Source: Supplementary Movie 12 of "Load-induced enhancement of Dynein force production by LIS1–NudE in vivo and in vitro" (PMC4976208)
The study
The authors use an optical trap as a controlled obstacle to lipid droplets that motors carry along microtubules in living COS1 cells. They record the droplets' attempts to leave the trap and test what motor regulators contribute.

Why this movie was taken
It is one of a set of example recordings of single droplets in a fixed, moderate-power trap. The cells appear to be unmodified controls; this is inferred from the file order and labels, as the listed caption describes a different, fluorescence movie. Imaging is label-free differential interference contrast, in which a droplet shows a bright and a dark side. Single panel. "Plus Ends" at the top marks the side towards which microtubule plus ends point (mainly the cell periphery); minus ends point towards the cell centre. The trap itself is not marked in the frames supplied. The printed clock runs from 17:18:55.75 to 17:19:13.97, about 18 s over 270 frames. Scale bar 1 µm, from the captions of the other droplet movies.

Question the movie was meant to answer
How does a moving droplet behave over time when a stationary trap opposes its motion, and in which direction does it move?

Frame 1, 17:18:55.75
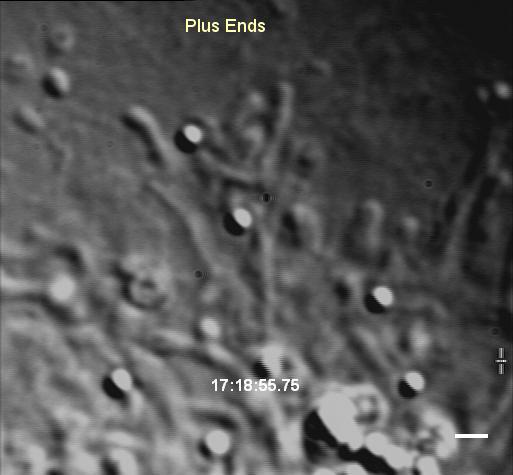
This is the thin outer cytoplasm of a living COS1 cell, where lipid droplets ride on microtubules. Each droplet is a neutral-lipid core, mainly triglyceride and sterol ester, under a phospholipid monolayer whose proteins recruit motors. From other work, kinesin-1 drives most plus-end travel, toward the cell edge, and cytoplasmic dynein with dynactin drives minus-end travel, toward the centre. Both can sit on one droplet, so runs often reverse.

Lipid refracts light more than cytoplasm does, so droplets stand out here as sharply shaded spheres, most under 1 µm across. That same property lets a focused laser hold one and pull it back with a force that grows with displacement. The experiment asks whether the motors stall, detach, retry or reverse under that load.

Droplets are scattered through the periphery and crowd into a cluster toward the minus ends, among softer, elongated organelles that are probably mitochondria. The droplet just above the clock, on the plus-end side of that cluster, has comb-like edges; in interlaced video these suggest it is already moving within a single frame. It may be the trapped one, but one frame shows neither the trap nor the direction of motion. Most other droplets have clean outlines, so they are slow or still at this instant.

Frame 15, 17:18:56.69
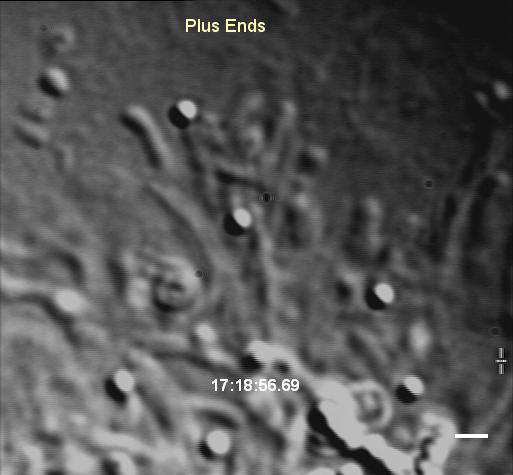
Motors are carrying the outermost well-defined droplet, beside the short rod-like organelle, toward the plus ends. It covers about 0.75 µm in 0.94 s without a reversal, running near 1 µm/s at first and about half that later. This direction and speed point to kinesin-1, but the slowing has several possible causes: crowding, a change in the number of engaged motors, or drag from its surroundings.

The next droplet inward, between it and the ring-shaped vesicle, is pinned. Its position wanders by only about 0.005 µm, whereas clean-edged droplets elsewhere jitter by 0.02–0.05 µm from one frame to the next. Idle motors or crowding alone should leave it jittering like its neighbours, so this droplet is now the best candidate for the one in the trap, although a tight tether cannot be excluded.

The droplet above the clock shifts about 0.3 µm, mostly sideways, and the bright material behind it draws out into a band toward the cluster, so it is unlikely to be the trapped one. The ring-shaped vesicle, perhaps endosomal, glides steadily about 0.8 µm across the plus–minus axis, so it either follows an oblique microtubule or is swept along by its surroundings.

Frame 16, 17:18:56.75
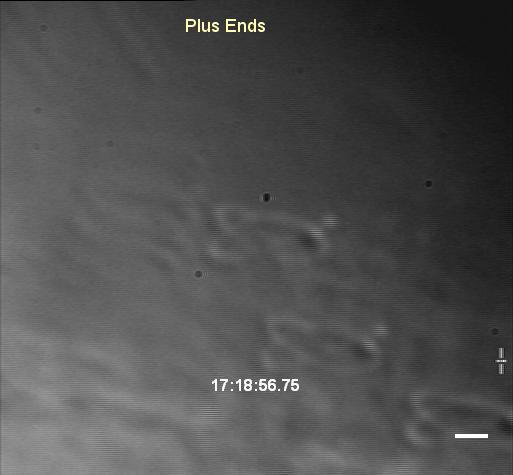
The cell as a whole has been displaced within 0.06 s, so this is not motor transport. Three droplets each leave the same faint looping trail about 3.5 µm long, and the trails keep the spacing those droplets had a moment ago. A shared path at tens of µm/s, far above kinesin or dynein speeds of a few µm/s at most, means the sample moved under the optics. The other organelles fade because the motion smears them; they have not disappeared.

The operator is probably moving the stage to bring a chosen droplet to the stationary trap, though an accidental jolt is possible. The droplet that had been pinned is one of the three leaving a trail, so whatever held it no longer does. If that was the trap, the sudden move has pulled the droplet free, or the trap was off at that moment; a tether to the cytoplasm would simply travel with the cell.

Motor behaviour cannot be read here, and later positions must be judged against neighbouring organelles.

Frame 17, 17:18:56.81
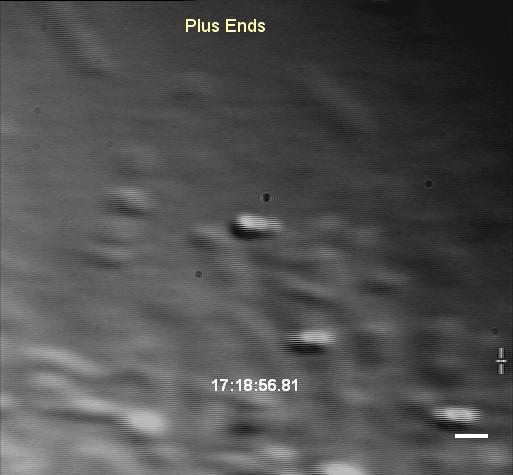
The cell is still being carried bodily under the optics, but more slowly, so its droplets and organelles are becoming recognisable again. The three droplets that left looping trails are now short, parallel streaks about 1.5 µm long. Their spacing is nearly unchanged, and the organelles around them are smeared along much the same axis. A blur approaching 1 µm within one video frame is still too fast for kinesin or dynein, and it supports a stage movement or a jolt that is dying down.

Because the spacing survives, the droplets are moving with the cytoplasm, probably held by cytoskeletal crowding, microtubule attachment or both. Motors may well have kept walking: at 1 µm/s, a droplet would advance only about 0.06 µm in this interval, which the blur would hide.

No droplet stays sharp or lags behind its neighbours, so there is still no sign of a trap holding one. Attachment, stalling and direction of travel cannot be judged until the cell is still.

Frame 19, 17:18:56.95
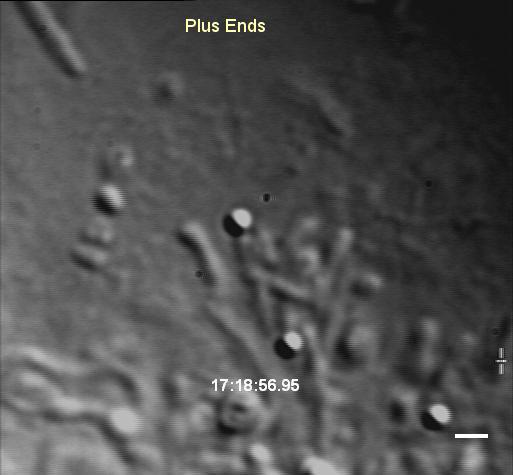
The cell has come to rest under the optics about 4 µm from where it was at 56.69, and its droplets, mitochondria-like rods and other organelles are sharp again in nearly their former arrangement. The cytoplasm therefore took the movement as a largely elastic, connected body, with no droplet torn from its neighbours. Just before settling, most droplets showed two images about 1 µm apart within one video frame, which fits the turning points of a dying vibration. The lasting displacement favours a deliberate stage step that rang as it stopped over an accidental jolt.

The step has put the outermost droplet, beside the rod, within about 0.1 µm of the place where the other droplet had been pinned, which suggests that the trap is there. Two details fit the trap taking hold of it. It swung less than the others in the blurred frame, about 0.7 µm, and it has settled about 0.3 µm farther plus-ward relative to the rod than before the step. Continued kinesin travel during the 0.26 s of movement could explain that offset too. The previously pinned droplet has travelled with the cell, so it was not permanently held. The pause is too short to judge motor-driven movement.

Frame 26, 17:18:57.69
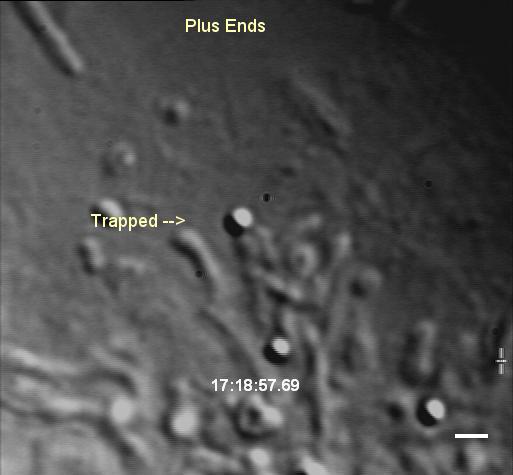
The outermost droplet, beside the rod, is now marked as the trapped one, and its plus-end run is interrupted. It stays within about 0.1 µm of one place for 0.74 s, a third of a second of which is missing from the recording, whereas its earlier speed of 0.5–1 µm/s would have carried it roughly 0.4–0.7 µm. The trap is probably restraining it, and the adjacent rod's drift of about 0.25 µm argues against the droplet simply moving with its surroundings. A stall, weakly engaged motors or no attached motors would all look alike here, since the trap centre is not marked.

Transport continues elsewhere: the small vesicle nearest the cell edge moves about 0.7 µm toward the minus ends, close to 1 µm/s, as dynein could drive. The droplet now above the clock is the one that was pinned before the stage step, not the droplet that first lay there, which has left the field. It starts moving as soon as the cell is still, shifting about 0.4 µm, mostly sideways. That release fits the trap having held it first, and the outermost droplet's reduced swing is now better explained by the trap.

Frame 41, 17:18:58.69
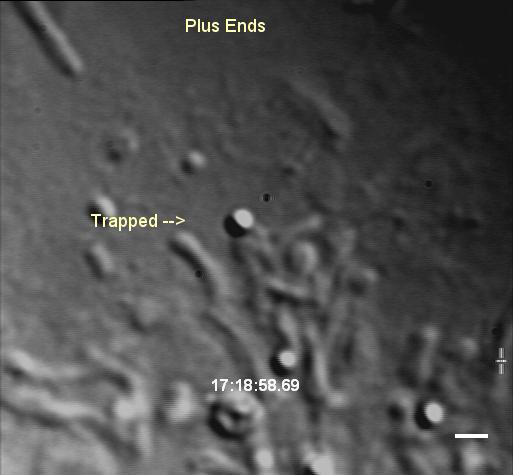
The trapped droplet makes its first small excursion against the trap, toward the minus ends. From 57.95 to 58.15 it slides about 0.1 µm minus-ward, then springs back about 0.07 µm by 58.34, most of it within 0.07 s, and stays still afterwards. A short dynein pull that ends in detachment would look like this, with the trap drawing the droplet home. The adjacent rod drifts a similar distance minus-ward over the same time and recovers only partly, so a local tug on both is possible. It settles about 0.03 µm minus-ward of where it was held before, so it may have been leaning slightly plus-ward until then.

The tracks nearby support fast travel. The small peripheral vesicle continues toward the minus ends, covering about 1.5 µm in the first 0.65 s, over 2 µm/s, then nearly stops. Dynein could produce this run, and the halt, without any trap, could be motor detachment, an opposing motor or crowding. The droplet above the clock creeps about 0.4 µm minus-ward, while its neighbouring rod shifts only 0.1–0.2 µm. Much of its motion is therefore its own, although slow enough to reflect either motors or being pushed by moving organelles.

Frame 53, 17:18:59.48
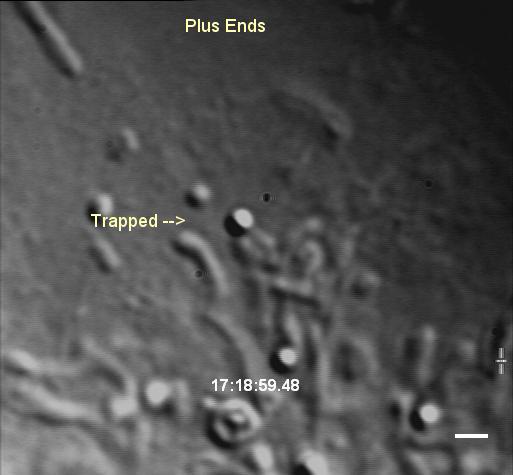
The trapped droplet makes no further excursion. It now stays within about 0.02 µm of one place, extending the hold to roughly 2.5 s. This keeps slack, weakly engaged or unattached motors plausible after its brief slip, but a small steady pull still cannot be excluded.

Only about 1.5 µm away, the small peripheral vesicle resumes minus-end travel. After staying almost still for about half a second, it covers nearly 1 µm in 0.26 s, over 3 µm/s. Its earlier halt was therefore a pause; dynein probably re-engaged, or an obstacle or opposing motor gave way. Cytoplasm close to the trap still supports fast transport.

Deeper in the cell, a blurred bright body, probably a lipid droplet, shifts about 0.7 µm sideways and sharpens, leaving a paler neighbour behind. It probably changes depth as it moves, by motors or by being pushed. The droplet above the clock now jitters by 0.1–0.2 µm without net progress, so its minus-ward creep was not sustained.

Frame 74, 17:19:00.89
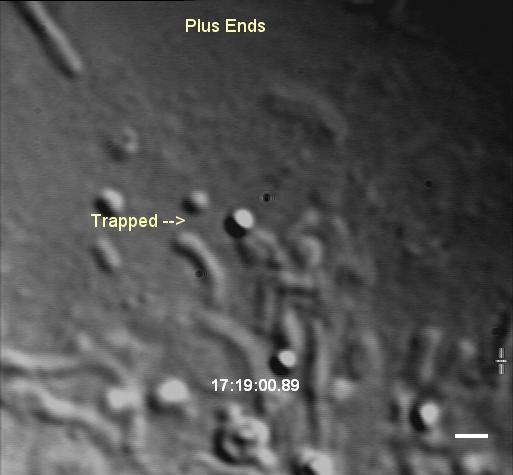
The trapped droplet still makes no visible attempt to escape. It stays within about 0.1 µm of one place, extending the hold to roughly 3.9 s, while lipid cargo elsewhere keeps moving.

The droplet above the clock makes a brief bidirectional excursion. After a slight sideways drift it jumps about 0.4 µm plus-ward within 0.2 s, pauses for roughly 0.3 s, then returns minus-ward over about half a second. Kinesin followed by dynein could produce this reversal without a trap, but elastic recoil of a tether or crowded cytoplasm is also possible, because it ends near where it began.

The small peripheral vesicle's fast minus-end run has ended. It moves obliquely about 0.5 µm toward the trapped droplet, then mostly back sideways, perhaps by switching tracks or on a flexing microtubule. Deeper in the cell, the bright body slides about 0.5 µm back over its paler neighbour; overlap alone does not show fusion.

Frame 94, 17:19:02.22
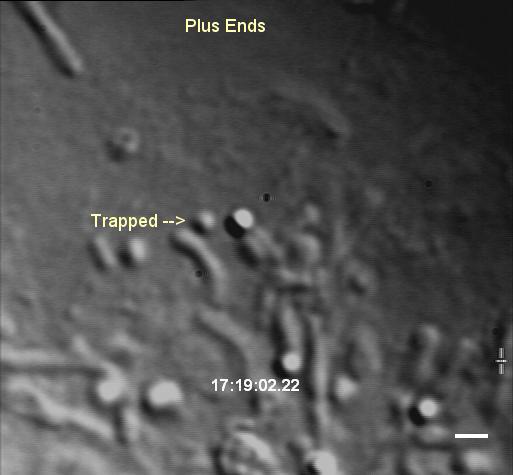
Dynein is probably driving fast minus-end transport close to the trap, while the trapped droplet still makes no visible escape attempt. That droplet stays within about 0.1 µm of one place, extending the hold to roughly 5.2 s.

Another droplet, beyond the small peripheral vesicle, barely moves for almost 0.9 s. It then runs about 1.5 µm minus-ward and obliquely in just under half a second, about 3 µm/s, and ends beside a short rod. Its sudden start suggests motor engagement, or release from a tether or opposing motor. The small vesicle also resumes minus-end travel, moving about 0.6 µm with more than half of that in the last 0.2 s. The short rod and the curved mitochondrion-like organelle hardly shift, so bulk flow cannot explain these runs.

The droplet above the clock only drifts about 0.2 µm sideways. Local tracks and motors evidently work, but why the trapped droplet is quiet remains unresolved: unattached motors and a steady, small pull would look alike.

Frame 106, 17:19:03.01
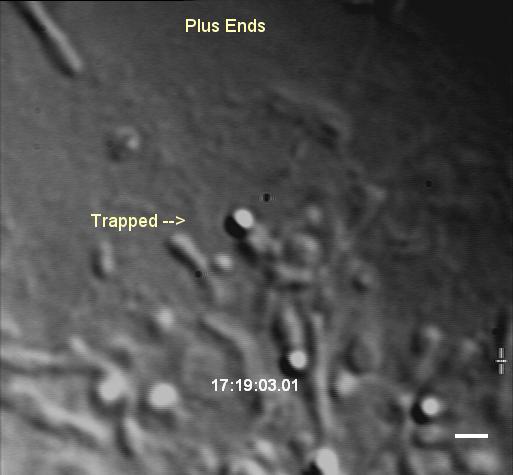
Dynein is probably driving two cargoes toward the minus ends past the trapped droplet, which still makes no visible escape attempt. It stays within about 0.1 µm of one place, extending the hold to roughly 6.1 s.

The small peripheral vesicle passes about 1 µm from it, covering about 0.8 µm in the first 0.26 s, near 3 µm/s, then continuing slowly with a brief pause. The other droplet leaves the short rod and travels about 2.3 µm, averaging close to 3 µm/s with no reversal, though its pace is uneven. It also softens, probably as its track changes depth.

Both paths slope the same way, which fits two roughly parallel microtubules. Bulk flow remains unlikely, because the short rod shifts only about 0.2 µm, although it tilts. The curved mitochondrion-like organelle's inner end fades, probably bending out of focus. The trapped droplet's quiet therefore looks local to its own motors, their attachment or the trap, rather than a general halt of transport.

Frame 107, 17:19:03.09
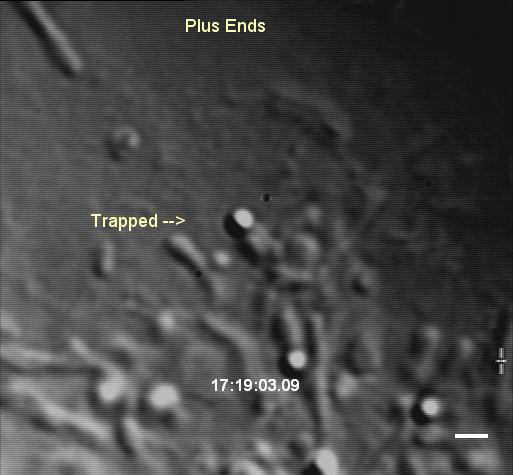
The trapped droplet makes no visible escape attempt over just 0.08 s, and the system hardly changes. The hold is now about 6.1 s, with no step or snap-back in this interval. At 1 µm/s, a motor would carry cargo only about 0.08 µm in this time, so the interval by itself cannot separate a stall from unattached motors.

The droplet that left the short rod has moved at most 0.1 µm farther minus-ward. Continuing at its recent pace of about 3 µm/s would have taken it roughly 0.25 µm, so dynein-driven travel has probably slowed or paused there, though this is close to the measurement limit. The small vesicle shifts about as little, slightly back toward the plus ends, too little to call a reversal.

The fine striping also crosses empty background, so it reflects a brightness difference between video fields rather than organelle motion.

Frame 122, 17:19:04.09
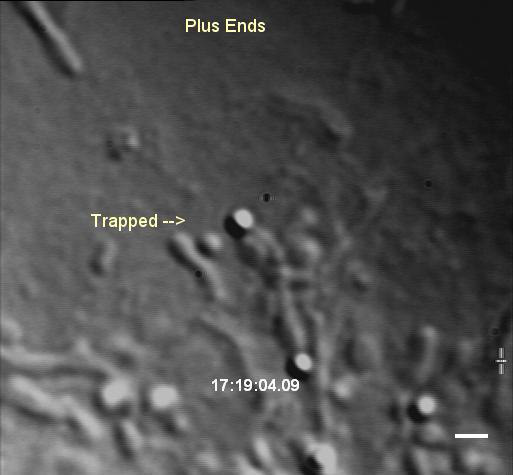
The small vesicle beside the trapped droplet reverses toward the plus ends, while the trapped droplet stays within a few hundredths of a micrometre of one place, now held for roughly 7.1 s and quiet since its brief slip in the second second of the hold. The vesicle hardly moves until about 03.42, then backtracks about 0.5 µm in half a second and pauses between the mitochondrion-like rod and the trapped droplet. That pace, near 1 µm/s and slower than its minus-end bursts, fits kinesin taking over from dynein. Recoil of a strained track or tether is also possible, but the rod's near end hardly shifts, which argues against bulk flow.

The other droplet creeps minus-ward, blurs, and is lost among deeper material. It has probably left the focal plane, perhaps after about 1 µm more travel, rather than dissolved or fused. The rod's inner end returns to view, supporting bending in depth.

Reversals thus occur nearby without the marked trap load, so load is not needed to reverse cargo in this part of the cell.

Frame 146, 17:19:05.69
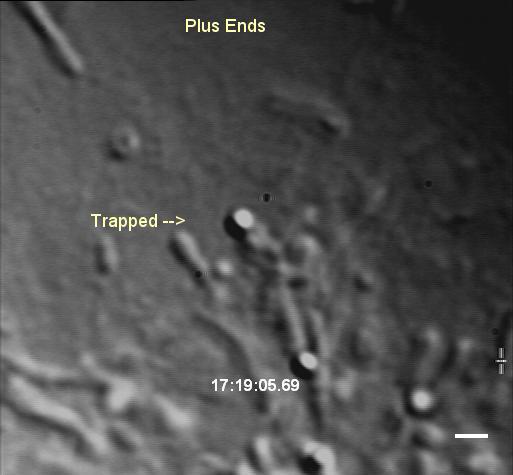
Dynein probably takes over again on the small vesicle beside the trapped droplet, while that droplet still makes no visible escape attempt, staying within about 0.1 µm of one place and extending the hold to roughly 8.7 s. The vesicle pauses for a little over 1 s after its short plus-end trip, then runs about 0.8 µm minus-ward along the flank of the mitochondrion-like rod. Most of that comes in the last 0.27 s, at about 2 µm/s. A pause followed by a sudden start fits opposing or unengaged motors giving way to dynein, though release from a tether is possible. The rod's near end barely shifts, so the vesicle is not carried by flow; its inner end fades again, probably by bending in depth.

Deeper in the cell, the bright body that is probably a lipid droplet sits still for about 1 s, then shifts roughly 0.6 µm obliquely minus-ward, becoming drawn out and dim. It is probably moving out of focus as it travels, rather than deforming. The droplet above the clock drifts less than 0.2 µm. Untrapped cargo thus also has long pauses, so the trapped droplet's stillness need not come entirely from the trap.

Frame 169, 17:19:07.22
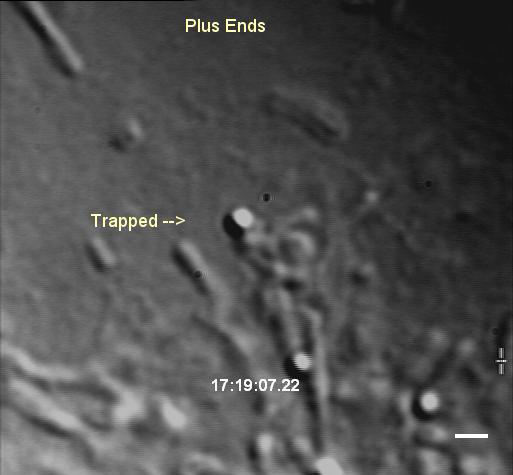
Dynein probably carries the small vesicle away from the trapped droplet, which still makes no visible escape attempt and has stayed within about 0.1 µm of one place for roughly 10.3 s. The vesicle continues its minus-end run without a reversal, speeding up from about 1 to 2 µm/s. After about 1.1 µm it dims near the inner end of the mitochondrion-like rod. A faint brightening then advances along its path to the curved organelle, so it probably goes deeper as it travels, though overlap hides its end point. The rod's near end hardly moves, which again argues against flow.

The drawn-out bright body regains a compact, bright outline almost in place, supporting a focus change over lasting deformation. The droplet above the clock stays put, then edges about 0.2 µm sideways. Fast transport so near the trap makes a local lack of tracks unlikely, but a weak steady pull and unattached motors remain indistinguishable.

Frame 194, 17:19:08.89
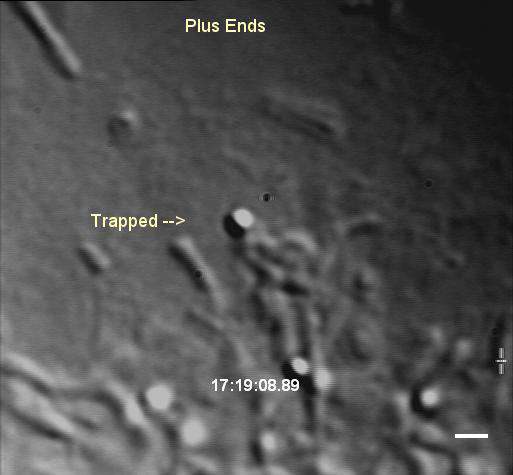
The trapped droplet stirs, this time plus-ward. At about 07.6–07.7 it moves roughly 0.04 µm toward the plus ends and slightly sideways, stays there for about a second, then returns within about 0.14 s by 08.76. It does not follow when the whole cell jogs about 0.08 µm the other way at 07.9, as a trapped cargo should not. A small kinesin pull ending in detachment is plausible, but the ring-like organelle beside it also changes outline around the time of the return, so a push or tether from that neighbour could have moved it. The droplet has now been held for roughly 11.9 s.

Lipid cargo deeper in the cell also becomes active. The bright body that is probably a lipid droplet sits almost still for about 0.8 s, then moves roughly 0.7 µm plus-ward and sideways. The fastest step, about 0.5 µm in 0.26 s, is near 2 µm/s, which suits motors, perhaps kinesin, although elastic release is possible. As it moves, a second bright body appears about 1.5 µm away; arrival from another depth is likelier than fission, which is not seen.

Another bright body sharpens beside the droplet above the clock, which itself shifts only 0.1–0.2 µm. Proximity may be crowding or overlap, so it shows neither contact nor fusion.

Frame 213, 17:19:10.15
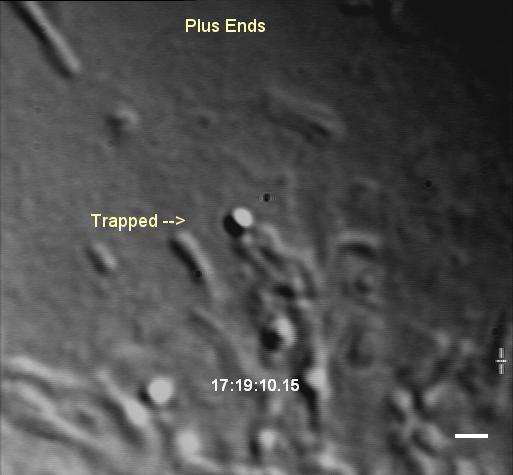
Kinesin has probably engaged on the droplet above the clock, which breaks from its long, jittery confinement into its first sustained plus-end run. It shifts only 0.1–0.2 µm until about 09.76, then travels about 1.1 µm obliquely in 0.4 s, near 3 µm/s and with no reversal. That is fast for kinesin-1, so low drag, several motors or initial elastic release may contribute. The bright body beside it stays behind, so the two had not fused, and bulk flow did not carry them. The droplet's image softens during the run, through motion, a change in depth or both.

The trapped droplet, held for roughly 13.2 s, sits still for most of a second, then edges about 0.03 µm plus-ward between 09.6 and 09.8 and stays there. This may be a weak plus-end pull balanced by the trap, or slight pressure from the strand-like organelles drawn up beside it. It is too small to separate the two.

In the deeper cluster, another sharp droplet vanishes within 0.2 s; leaving focus is far likelier than dissolving.

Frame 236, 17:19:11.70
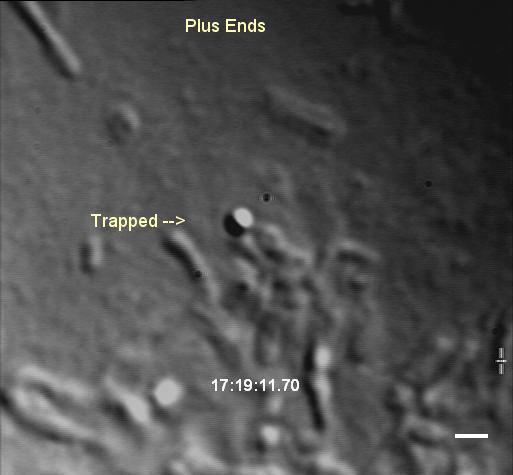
Kinesin probably keeps carrying the droplet above the clock toward the plus ends, but more slowly. It advances obliquely about 0.5 µm in 0.27 s, near 2 µm/s, then about 0.3 µm in a similar time. Its outline widens and softens before it is lost by 10.97, about 2.5 µm short of the trapped droplet when last distinct. It has probably changed depth among the crowded organelles. The slowing could reflect drag, loss of motors or unseen travel in depth.

The bright body it left behind later follows plus-ward, moving about 0.6 µm along a narrow organelle, at best near 1 µm/s. Kinesin could drive this too, although bending of that organelle could contribute. In the deeper cluster, one bright droplet fades out of focus while its neighbour shifts about 0.25 µm sideways.

The trapped droplet, now held for roughly 14.7 s, keeps its slight plus-ward lean of about 0.03 µm throughout, although the adjacent rod's outer end shifts about 0.2 µm. A lean this steady would fit a small constant pull as well as a passive push from its neighbours, so it does not settle whether its own motors are engaged.

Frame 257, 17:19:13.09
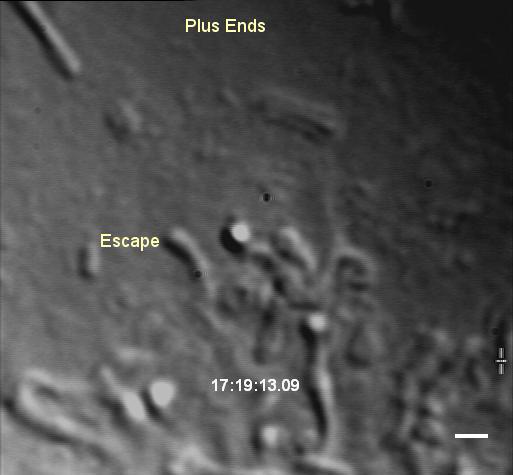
The trapped droplet breaks its long hold and leaves toward the minus ends, opposite to the plus-end run it was making before capture. The exit comes in stages. Between about 11.8 and 12.2 it loses its slight plus-ward lean and slides roughly 0.09 µm minus-ward. It then nearly halts for about 0.3 s, as if taking up load, and advances again as the "Escape" label appears at 12.50. From 12.62 it covers another 0.3 µm in just under half a second, about 0.7 µm/s, with no snap-back. The adjacent rod hardly shifts, so bulk flow is unlikely. Dynein has probably engaged or gained the upper hand, perhaps as several motors pulled together or as kinesin let go; the change from plus-ward lean to minus-ward travel would suit the latter. Relaxation of a strained tether is less likely for such sustained travel. Unlike the brief minus-ward slip soon after capture, this pull holds.

Deeper in, the bright body on the narrow organelle jumps about 1.1 µm plus-ward in roughly 0.3 s, overshoots by 0.3 µm, then slips back as far. Kinesin plus elastic recoil could explain this, so cargo direction is set locally.

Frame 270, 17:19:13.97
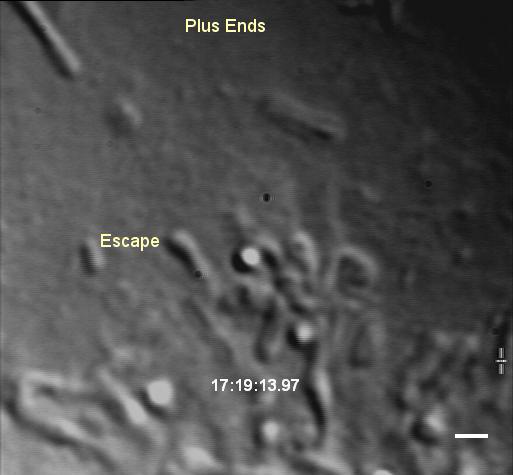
Dynein probably completes the escape, taking the droplet toward the minus ends to about 1.4–1.5 µm from where it was held. From 13.09 it speeds up from about 1.5 to 2.5 µm/s. That fits a trap whose grip weakens as the droplet leaves its focus, since motors speed up as load falls, although extra dyneins engaging could do the same. From 13.36 its path bends sideways beside the curled organelle. It turns at about 13.62 and slips back about 0.3 µm at roughly 1 µm/s, ending about 1.15 µm from the trap. Crowding, elastic recoil or a brief kinesin pull could explain this; it is not a return to the trap. The adjacent rod shifts at most 0.15 µm, so flow did not carry the droplet.

The bright body on the narrow organelle slides about 0.5 µm sideways off its tip, then 0.25 µm minus-ward, so the two were not fused.

This droplet thus ran plus-ward, was held about 15 s with only one short minus-ward slip and small plus-ward leans, then left minus-ward. Load may have favoured that reversal, but untrapped cargo reverses too, and one recording cannot separate the two.

